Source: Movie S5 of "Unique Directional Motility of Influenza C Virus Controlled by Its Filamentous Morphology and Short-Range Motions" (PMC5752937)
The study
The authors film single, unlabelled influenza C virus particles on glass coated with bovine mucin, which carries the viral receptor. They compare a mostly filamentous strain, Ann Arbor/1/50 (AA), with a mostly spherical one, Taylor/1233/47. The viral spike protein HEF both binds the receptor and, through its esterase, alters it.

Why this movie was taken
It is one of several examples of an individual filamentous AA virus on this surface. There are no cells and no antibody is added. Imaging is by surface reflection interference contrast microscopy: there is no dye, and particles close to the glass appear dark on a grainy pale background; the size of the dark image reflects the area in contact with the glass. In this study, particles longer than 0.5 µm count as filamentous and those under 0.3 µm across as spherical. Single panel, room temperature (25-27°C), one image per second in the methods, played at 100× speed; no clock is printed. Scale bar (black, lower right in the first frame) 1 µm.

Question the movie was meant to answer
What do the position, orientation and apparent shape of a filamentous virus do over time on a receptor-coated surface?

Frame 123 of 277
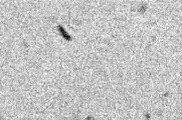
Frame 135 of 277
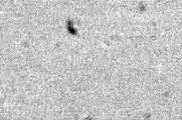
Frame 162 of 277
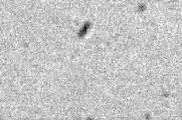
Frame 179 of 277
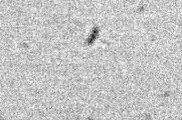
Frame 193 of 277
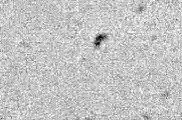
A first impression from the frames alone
All three strong bend or lift episodes along the path may sit at pre-existing surface marks, not only at the lost particle's spot. Seen: the notes link one bridging event to the lost particle's spot. A very faint mark, which I can pick out from frame 1 onward (also frames 24, 34, 48, 57 and 105, and again at 182, 261 and 277), lies about where the filament bows at 127-135, flips at 142 and lifts at 144-150. At the lost particle's spot the filament bows at 193-198 and bridges at 206. Near the upper particle it bows again at 269. Each time the ends move ahead and the hollow faces the mark. Inference: the filament may wrap around small bound objects that stop its middle, so surface clutter, not only receptor density, may set where it turns. Against this, the bows at 103 and 217 have no obvious mark in their hollow, and the first mark is close to the noise.

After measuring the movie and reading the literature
Two of three virus lifts lie beside marks
One crawling influenza C filament lifted partly off the glass three times, twice beside small objects already stuck there and once, most strongly, where none was visible, while a filament in a second movie swept past three such marks without lifting or turning.

The test this claim needs, lifts per mark crossing over many filaments, cannot be run here, and the partial tests available mostly went against the general claim.

A filamentous influenza C virus crawls broadside over mucin-coated glass. The first reader proposed that its strong bends and lifts all sit at objects already on the surface. For lifts the count is two of three.

Those two are real. A mark barely visible in single frames stands out in averages of two independent halves and drifts with the specimen. The filament loses contact at frames 144-150 about 0.27 um from it. At 205-211 its middle turns bright with both ends dark, over the spot of the particle that seemed to leave. A flickering speck remains there, so something was probably still tethered. Both sites are the arrowheads of Fig 3A right.

The third lift, at 239-241, is the strongest: dark contact falls to about a fifth, 1 um from any mark. Only two of eight measured bends lie within 0.3 um of a mark. The late bow has no lift. The hollow often points forward anyway, and at 141-145 it faces away from the mark. Near-mark enrichment of bending is not secure (p 0.05-0.20); lift and turning give p 0.01-0.11 depending on radius and control, post hoc, on one filament.

In Movie S3 a filament passes over one clear specimen-bound mark for about 60 frames and touches two others, one of doubtful origin: none of the three encounters brings a lift or turn. Its curvature is somewhat higher right at the marks than just outside, but higher still far away. In Movie S4 one stand-up turn has no clear mark beneath it; a very weak one lies about half a micrometre off. So, in these three filaments, a visible mark was neither sufficient nor necessary.

The best account is the authors' own: filaments partly detach, stand up, flap and fall at a new angle. That this happens spontaneously is inference. A narrow version survives on one event: a proud, tethered particle may have raised the filament's middle at 205-211. Interference contrast shows height, not what lies underneath.

The paper reports and plots these turns; the text and figures I examined do not relate them to bound particles, and neither do the passages read in three other opened papers. Pinning of gliding microtubules is the nearest analogue (abstract only). The authors' 50 filaments would decide it: compare lifts per mark crossing with lifts per equal path length on clear surface.

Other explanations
(1) Bound objects generally set bends and turns: about 7%. For: 2 of 3 S5 lifts, lift and turn p 0.01-0.04 at 12 px. Against: 0 of 3 S3 encounters, 239-241, S4, only 2 of 8 bends within 7 px. (2) Only some objects matter, such as a loosely tethered tall particle at the lost spot: about 18%. For: bridge centred 0.3 px from it, bright middle with both ends dark, fluctuating residue before and after. Against: 1 event; the bright middle shows height, not its cause. (3) Marks and turns share a cause such as patchy mucin: about 5%; receptor not imaged. (4) Pixel artefact: about 2%; the faint mark drifts with the specimen, no duplicate frames, contact loss is several-fold.

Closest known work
Nearest opened: PMC5752937 (source; same turns and contact loss). Left as new: only the position of 2 of 3 lifts beside marks in one filament. PMC6516830 (opened by keyword): filamentous IAV moves away from its NA-rich pole; direction set by virus polarity; no obstacle passage found. PMC10214370 (opened by keyword): IAV on receptor gradients; no directional bias; mobile and immobile fractions attributed to virus heterogeneity. PMC5366856 (opened by keyword): IAV crawling and gliding; no obstacle passage found. PMC6107293 (abstract only): NA-dependent rolling. PMC9719553 (abstract only): gliding microtubules bend strongly after pinning, the nearest mechanical analogue, other system. PMC4790857 (abstract only): pinning points bend microtubules in cells.

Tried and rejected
Needed and not run: lifts per mark crossing across many filaments (only these movies are public here), mark height, receptor imaging, a radius fixed in advance. Rejected: faint mark as noise or optics dust. The first tracker merged the lost-spot particle at 224-227 and made a false bend peak; replaced in a check. P values depend on radius, so bending is not claimed. No duplicate frames. One S3 script failed midway and was rerun. S3 mark C does not drift with the others, so S3 rests on B and A; A is touched only at the filament's edge. The S4 tracker is approximate at the turns; a faster turn near frames 329-333 was not tested against marks, because the filament's own track contaminates the average there. S8 was not measured.

